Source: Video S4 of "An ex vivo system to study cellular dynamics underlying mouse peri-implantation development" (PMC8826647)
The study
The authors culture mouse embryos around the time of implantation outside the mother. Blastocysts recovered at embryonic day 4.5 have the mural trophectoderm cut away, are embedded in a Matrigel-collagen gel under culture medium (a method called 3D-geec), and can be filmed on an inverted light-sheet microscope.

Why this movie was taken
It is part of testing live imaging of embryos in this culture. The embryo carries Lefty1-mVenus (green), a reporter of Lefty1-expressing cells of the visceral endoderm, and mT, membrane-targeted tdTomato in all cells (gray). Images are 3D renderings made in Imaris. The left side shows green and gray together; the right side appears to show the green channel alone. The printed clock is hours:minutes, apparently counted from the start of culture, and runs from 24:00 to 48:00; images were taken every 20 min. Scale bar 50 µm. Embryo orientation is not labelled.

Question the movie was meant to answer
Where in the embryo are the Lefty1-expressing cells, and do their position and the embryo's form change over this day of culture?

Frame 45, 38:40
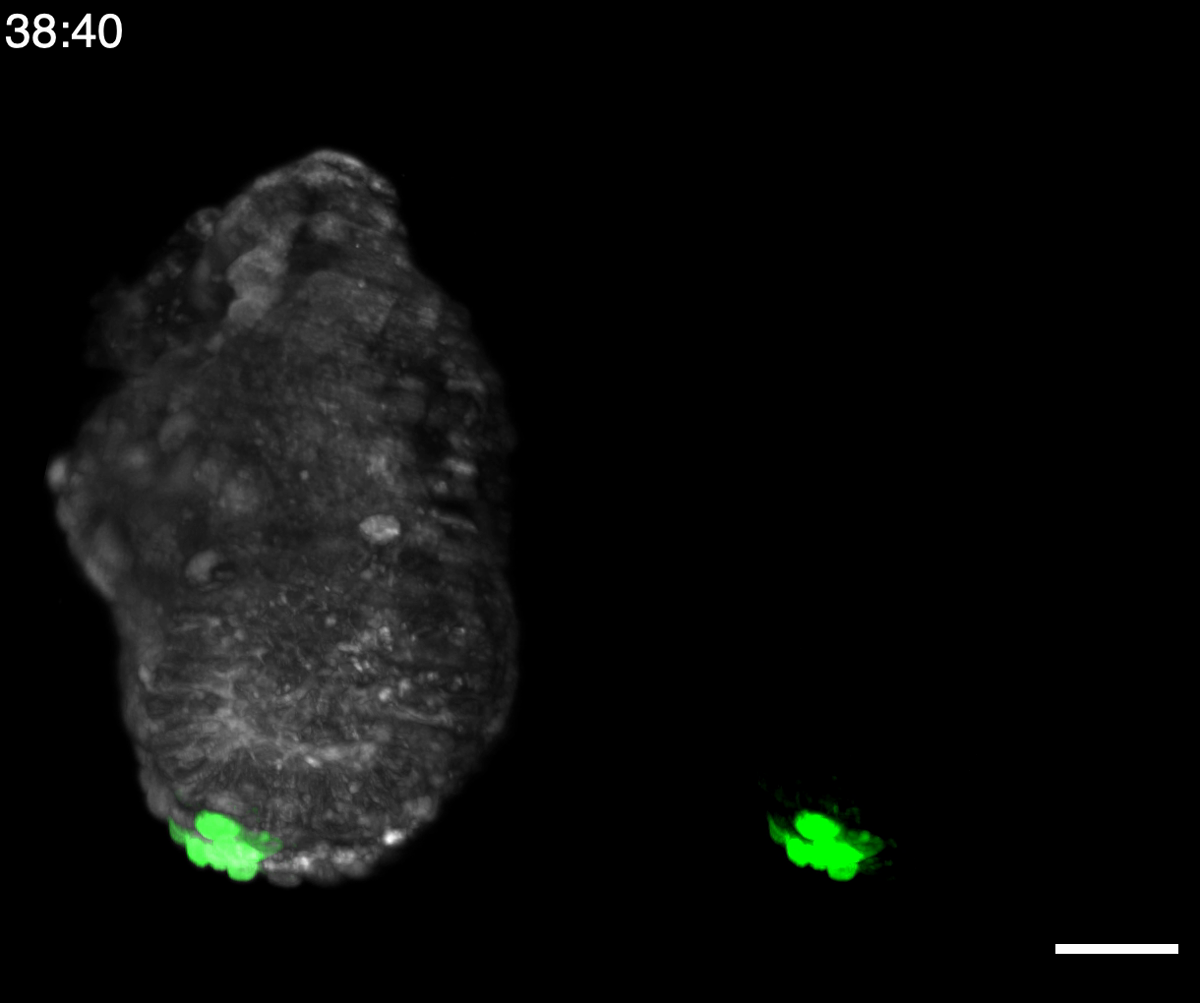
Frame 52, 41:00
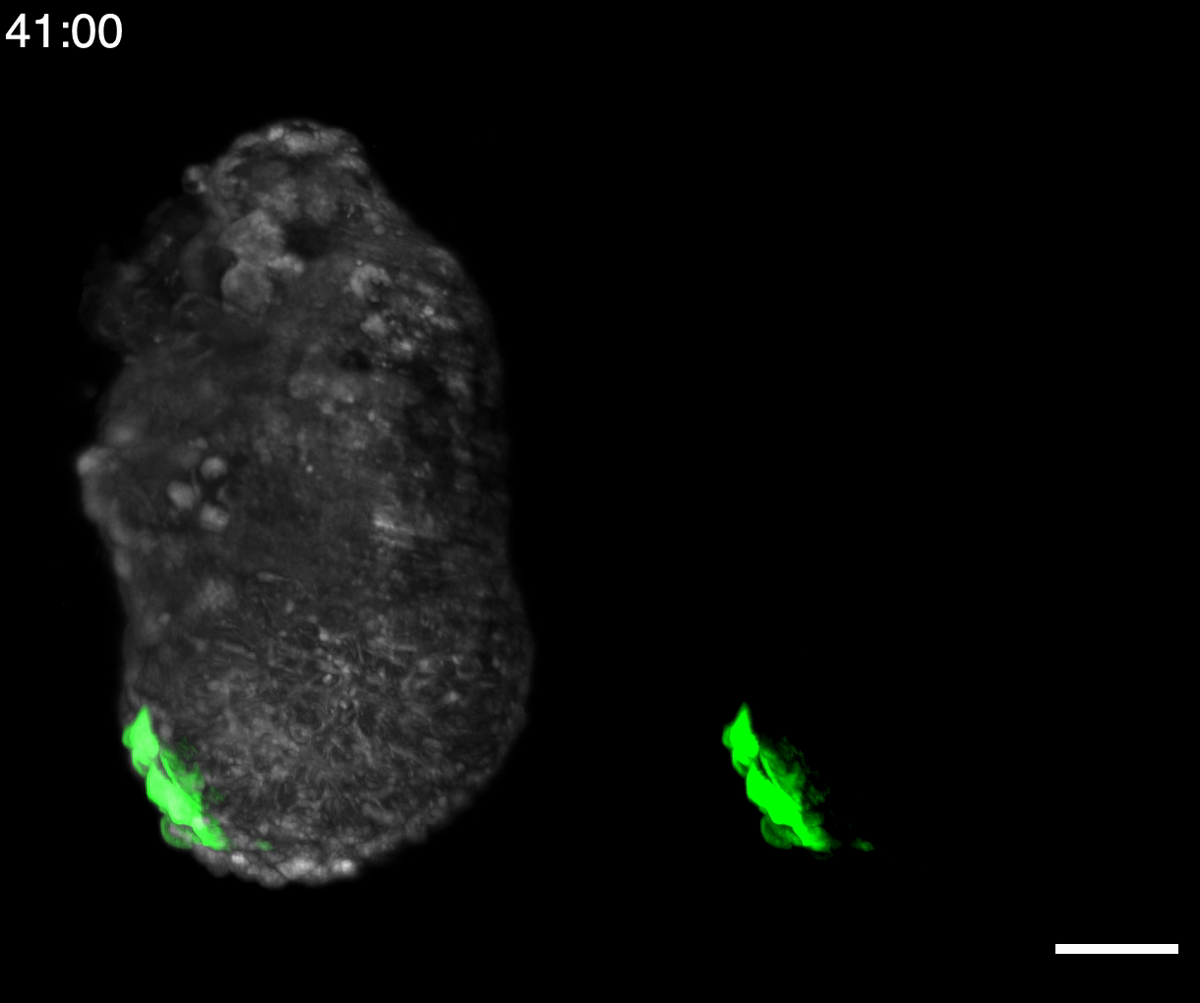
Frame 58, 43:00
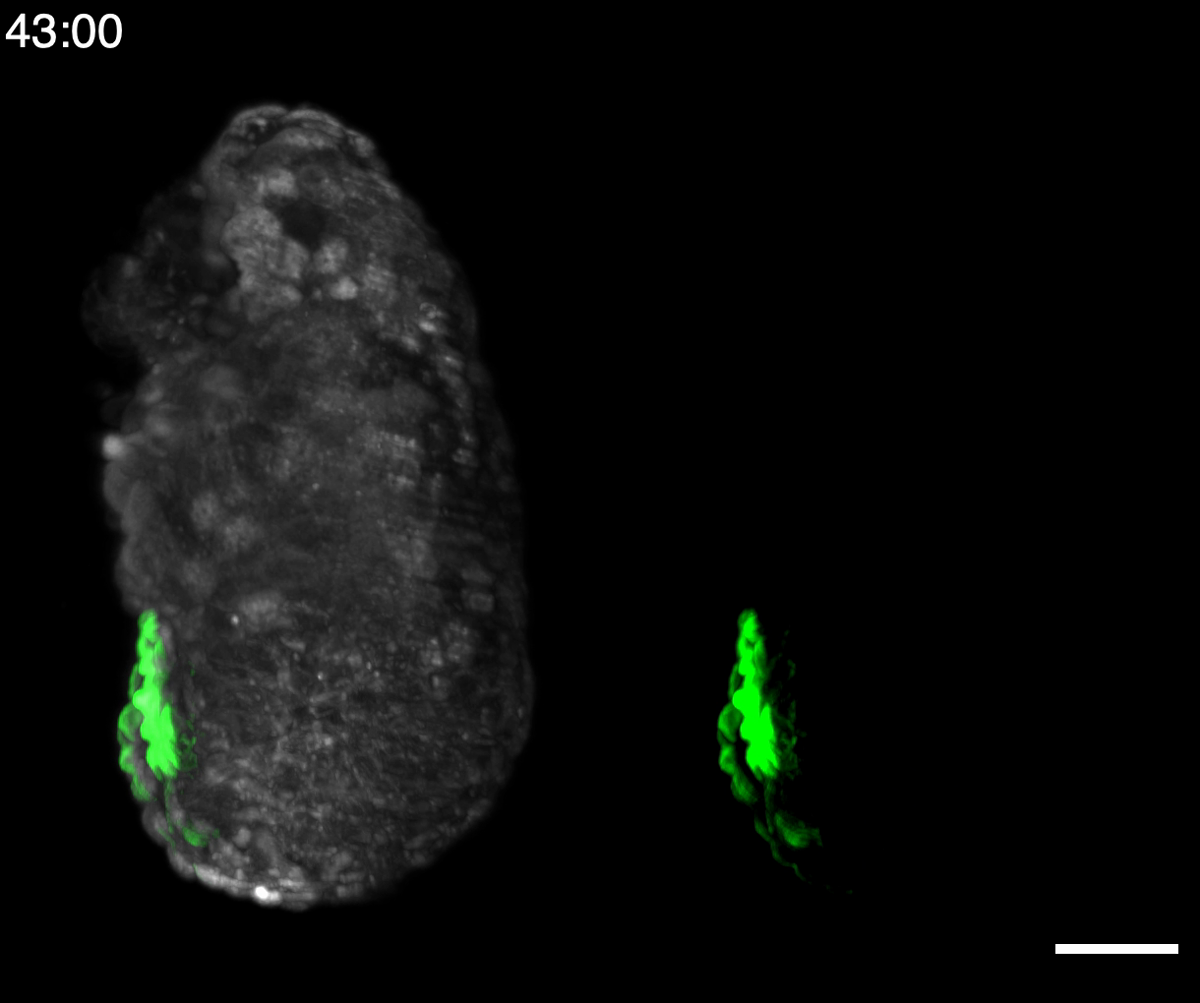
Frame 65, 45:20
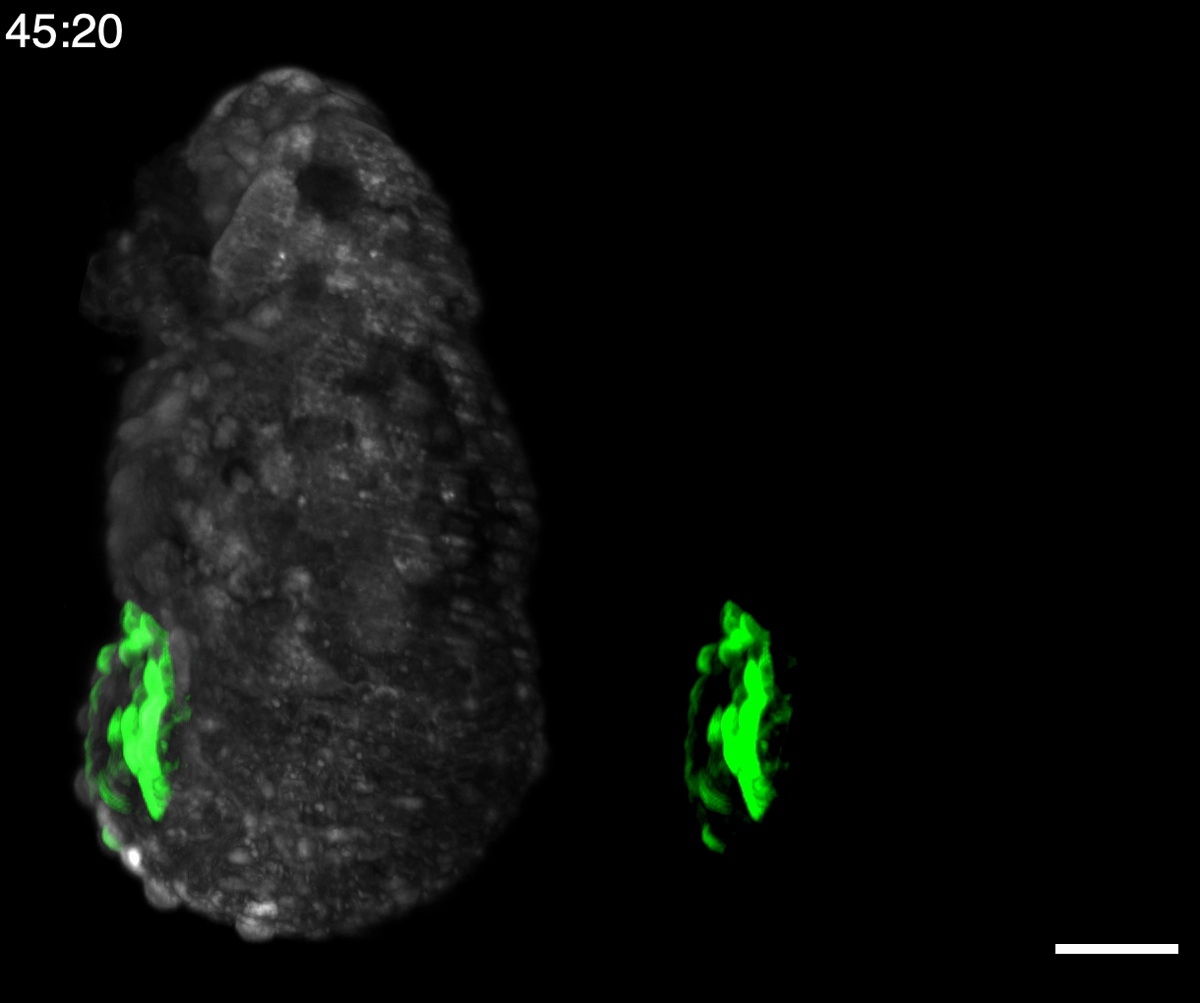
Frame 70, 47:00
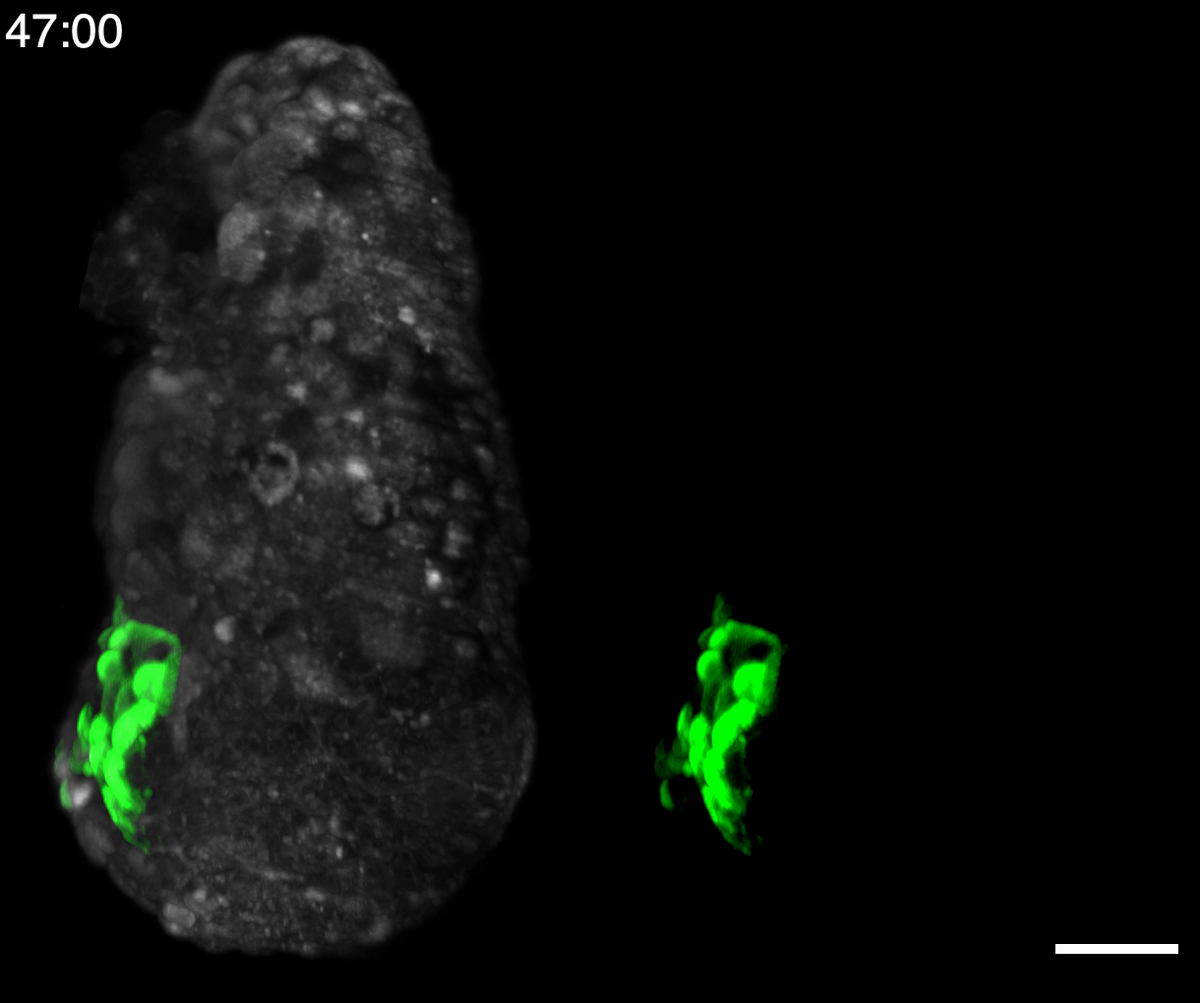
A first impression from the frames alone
Unlabelled endoderm may flow around the whole distal tip behind the migrating Lefty1 cells, starting before the main climb. Seen: tdTomato-bright endoderm cells sit on the far side of the tip at 38:20-38:40. A bright belt lies under the tip at 39:00-42:20. A bright spot then leaves the tip toward the Lefty1 group at 43:00-44:20 and rises behind it until 47:00, with a small Lefty1 remnant beside it. Earlier notes followed only the later part. If these are the same cells, their sideways travel is about 130 µm against the scale bar, while the embryo outline does not shift by a similar amount. Inference: the distal endoderm moves as a sheet, with posterior-side cells drawn in to replace the departing cells, rather than the Lefty1 group alone moving through a static layer. It also continues after the Lefty1 front has stopped. Identity between 38:40 and 40:20 is uncertain because several bright cells are present. Established: anterior visceral endoderm migration in mouse involves neighbour exchange and movement of surrounding endoderm.

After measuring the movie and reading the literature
Trailing endoderm cells follow the Lefty1 cells forward
In one cultured mouse embryo, outer-layer features at the tip, two of them followed from its far side, stream behind the Lefty1-labelled cells and keep coming after the leaders stop, matching a layer-wide movement already described for mouse embryos.

Tests that could not be run come first: 3D tracking, a second Lefty1 embryo, and ablation of Lefty1 cells. So the count is one embryo, and the cause of the movement is untested.

The mouse embryo sets its head-tail axis when signalling cells at the distal tip of the visceral endoderm move to one side. This movie shows Lefty1-marked cells making that move. The question was whether the unmarked endoderm stays still.

At the tip it moves. A kymograph of the unwrapped outline shows parallel bright streaks crossing towards the Lefty1 group. Both features I linked by hand did so (2 of 2): 133 µm sideways for the rear one, 103 µm for the one ahead, staying 15-24 µm apart.

On review I ran the missing test, motion against depth in the lab frame. The outer 8 µm moves towards the Lefty1 side in 25 of 28 intervals, about 5.4 µm per 20 minutes. The ensemble shift at 29-75 µm is zero, and an injected shift is recovered at every depth. The outline axis and extra-embryonic tissue also show no matching roll.

Some measurements go against a clean sliding sheet. Tissue at 16-29 µm moves partly, most at 40:20-42:40, which may be projected endoderm or real epiblast movement. Deep correlations are low. A window reaching up the right side gave small opposite sums for part of the time, so I claim movement at the tip, not around the whole far flank. That cells are drawn in to replace the leaders is inference.

Flow before the main climb is weak. The rear feature's identity is least certain at 39:00-39:40, when it dims. That movement outlasts the Lefty1 front's advance holds for the one feature followed so far: about 64 µm after 43:40. Faint Lefty1 signal lies over the leading feature from 41:40, but the display is thresholded.

In the source paper, Figure 5D's arrowheads mark only Lefty1 cells, and my text searches found no mention of the wider movement. It is established elsewhere: PMC5686177 describes global movement of embryonic visceral endoderm, bringing other cells to the tip, which then follow; PMC3042994, PMC4216468 and PMC11511681 agree. None of three other movies opened can test repetition.

The finding is real, its sheet reading is likely, and it is ordinary.

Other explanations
1. Whole-embryo roll or drift: axis within about 9 degrees, extra-embryonic texture net 0-26 µm, zero ensemble shift at 29-75 µm. About 3%.
2. Endoderm and outermost epiblast move together: the 16-29 µm layer moved -1.2 µm per interval overall and -3.7 in frames 50-57. This may be projected front-surface endoderm or real epiblast movement; the rendering cannot separate them. About 6% that epiblast shares most of the motion.
3. Different bright cells mistaken for one: possible at frames 46-48; about 15% for the far-side start. Automated flow does not need this link.
4. Debris sliding on the surface: features lie in outer-layer bumps at fixed spacing. About 3%.

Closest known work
Nearest opened: PMC5686177. Its introduction states that with distal endoderm migration all embryonic visceral endoderm undergoes global movement, bringing other cells to the distal tip, which become anterior endoderm and follow. Same phenomenon, cited there to earlier work; Takaoka 2011 was not opened.
PMC3042994 (opened): non-AVE cells over the epiblast also move, as part of a broader process; it describes cells ahead of the AVE, here cells behind.
PMC4216468 and PMC11511681 (opened): a later population from the distal tip follows and displaces the first.
PMC6553843 (opened): lists Shioi 2017 on global collective rearrangement (not opened).
PMC2914637, PMC3274502 (opened): neighbour exchange in an intact epithelium.
Left as new: only the measurement in one embryo cultured from E4.5.

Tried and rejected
Averaged strip profiles as an epiblast control: the mid strip moved leftward in 7 of 7 intervals in frames 50-57, then rightward late (+44 µm); the deep strip was inconsistent. Replaced by 2D ensemble matching with a positive control, which still shows partial movement at 16-29 µm. Epiblast block matching: ncc 0.3-0.47, soft evidence only. Video S3 as a repeat: single plane, no axis marker. Bleed-through as cause of faint tip green: the brightest red spot shows almost none until frame 65.

